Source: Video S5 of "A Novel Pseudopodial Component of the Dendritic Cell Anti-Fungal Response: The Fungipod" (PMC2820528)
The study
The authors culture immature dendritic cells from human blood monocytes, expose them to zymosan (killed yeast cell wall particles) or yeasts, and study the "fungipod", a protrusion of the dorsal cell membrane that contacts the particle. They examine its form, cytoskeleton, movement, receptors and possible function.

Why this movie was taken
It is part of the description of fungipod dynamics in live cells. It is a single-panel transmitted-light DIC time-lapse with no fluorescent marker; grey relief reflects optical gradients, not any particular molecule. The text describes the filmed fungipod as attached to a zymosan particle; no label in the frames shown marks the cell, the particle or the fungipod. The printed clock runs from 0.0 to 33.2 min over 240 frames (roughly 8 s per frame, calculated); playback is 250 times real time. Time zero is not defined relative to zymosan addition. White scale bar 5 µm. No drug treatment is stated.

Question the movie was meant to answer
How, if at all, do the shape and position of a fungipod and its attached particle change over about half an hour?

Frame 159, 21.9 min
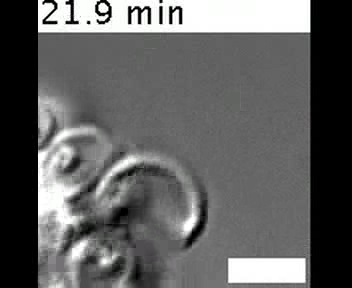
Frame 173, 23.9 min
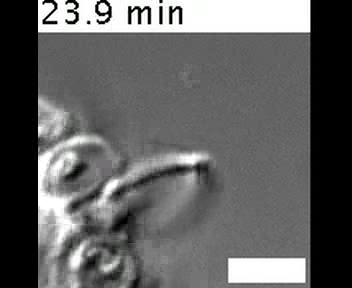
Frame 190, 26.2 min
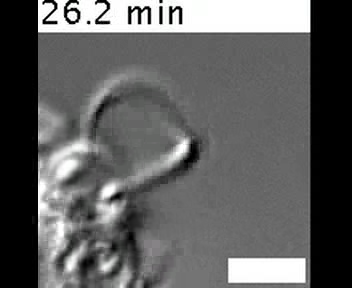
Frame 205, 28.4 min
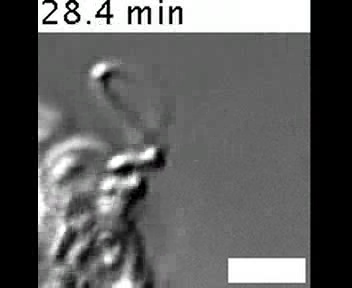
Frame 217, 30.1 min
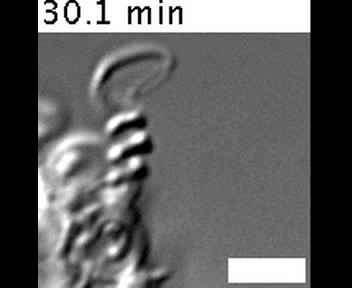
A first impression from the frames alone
The coil seems to need more contour length than the visible protrusion contained. Seen: the free arc at 21.9 min is about 11-12 µm long, and the loop above the three bands at 30.1 min has a perimeter of very roughly 12 µm. The later stalk has five to six bands about 2.7 µm wide. Inference: if each band were a roughly circular turn, each would take about 8 µm of contour, or some 40-50 µm in all. The three turns added after 30.1 min would alone use more than the visible loop. Winding existing membrane may therefore be insufficient, so new protrusion would have to be made at several µm/min, a speed plausible for actin-driven extension. The other options are flattened turns or a reserve hidden out of focus. This separates growth from mere refolding, which the notes leave open.

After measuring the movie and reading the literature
Coiling cell protrusion may lengthen while it winds
In the one immune-cell protrusion seen to wind into a corkscrew on a yeast particle, the visible length seems to rise modestly during winding, at far less per turn than first estimated, which fits the growth-with-rotation the authors already described but does not show that new material is made.

The decisive test, 3D length or membrane area during winding, cannot be run on this single-plane DIC movie, and only one coil was seen (0 of 4 other movies opened show one). What follows is limited to that coil.

A dendritic cell's protrusion, attached to a zymosan particle, sweeps round as a free loop for about 25 minutes and then winds into a corkscrew. The coil is real: its ridges all tilt the same way and are spaced 1.6 µm apart. New bands appear at the loop end while older ones keep their order. In one same-pose interval, about 1.2 minutes, one band was gained.

The reader's arithmetic was too high. The arc at 21.9 min projects to 11-13 µm, but just before banding the loop was 15-17 µm. Turns were costed from the outer width; a simulated coil suggests 4-6 µm each instead of 8, though it does not match tilt and width together. With 3.8-6.5 µm per turn the coil needs 19-39 µm, not 40-50. The loop visible at 30.1 min could supply the remaining turns, so the claim that they must exceed it is not supported.

A smaller deficit survives on central estimates. Between 26.2 and 30.1 min visible length rises by about 8 µm (5-95%: 3.6 to 13.1), or 0.9-3.4 µm/min. The same-pose test gives +2.5 µm (-0.3 to 5.2). If loops may be foreshortened by up to 30%, only one of three comparisons stays above zero, and after 30.1 min there is no clear gain. Hidden turns, out-of-plane loop or material paid out from the convoluted cell-side region (Figure 1) could supply the length. A thin limb seen from about frame 208 fits the last option.

So lengthening is somewhat more likely than not. Its cause was not tested here. The source paper already offers the explanation: growth is accompanied by rotation, and constrained rotation produces supercoiling, illustrated by this very coil in Figure 4H. It measures rearward flow of 225 nm/s and calculates that polymerisation can support it; the net rate needed here is well below that. Figure S4 lists F-actin as required for fungipods, but no inhibitor was applied during coiling. Filopodia elsewhere rotate and coil by actin-shaft twist (PMC8960877).

What is left as new is a rough length budget for one coil. A volumetric membrane label through one winding event would show whether contour is added, and from which end.

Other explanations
(1) Length drawn from the convoluted cell-side part, about 0.35, can coexist with growth. For: a thin low-contrast limb runs from the loop to the column centre from about frame 208; Figure 1A,B shows a convoluted proximal region as a normal part of fungipods. Against: the coil looks made of the thick strand; but thickness profiles were too noisy to settle it.
(2) Winding at constant length, with hidden turns or out-of-plane loop, about 0.3. For: foreshortened intervals include zero in 2 of 3 comparisons; nothing more is needed after 30.1 min. Against: central estimates are positive in all 3 comparisons up to 30.1 min.
(3) Flat pleats, below 0.05: all ridges tilt the same way.
(4) Codec or repeated-frame artefact, below 0.02: the coil persists over many frames and is printed in Figure 4H.

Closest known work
PMC2820528 (opened): nearest; the same coil, with growth plus rotation leading to supercoiling and polymerisation at the contact. Left as new: only a rough length budget and band-addition timing. PMC8960877 (opened in part): filopodia rotate, buckle and coil from twist in the actin shaft; same kind of event, but thinner protrusions, coiling linked to shortening and traction, no stacked coil gaining length. Titles and openings only: PMC3605414 (theory of helical bundles in filopodia), PMC3891563 (actin comet tails).

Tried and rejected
Automatic minimal-path tracing cut corners (10.6 versus 13.8 µm for frames 216 and 217), so hand centrelines with jitter were used. The jittered spread for frame 203 failed (36 µm) and is not used. Thickness profiles could not prove that one limb thins. The simulated coil did not match width and tilt exactly together: the measured tilt (0.51) is steeper than its single-start fits, many slope fits returned no value, and one-start versus two-start coils were not resolved; turn length therefore stays a range. The foreshortening limit of 30% in a check is an assumption, not a measurement.

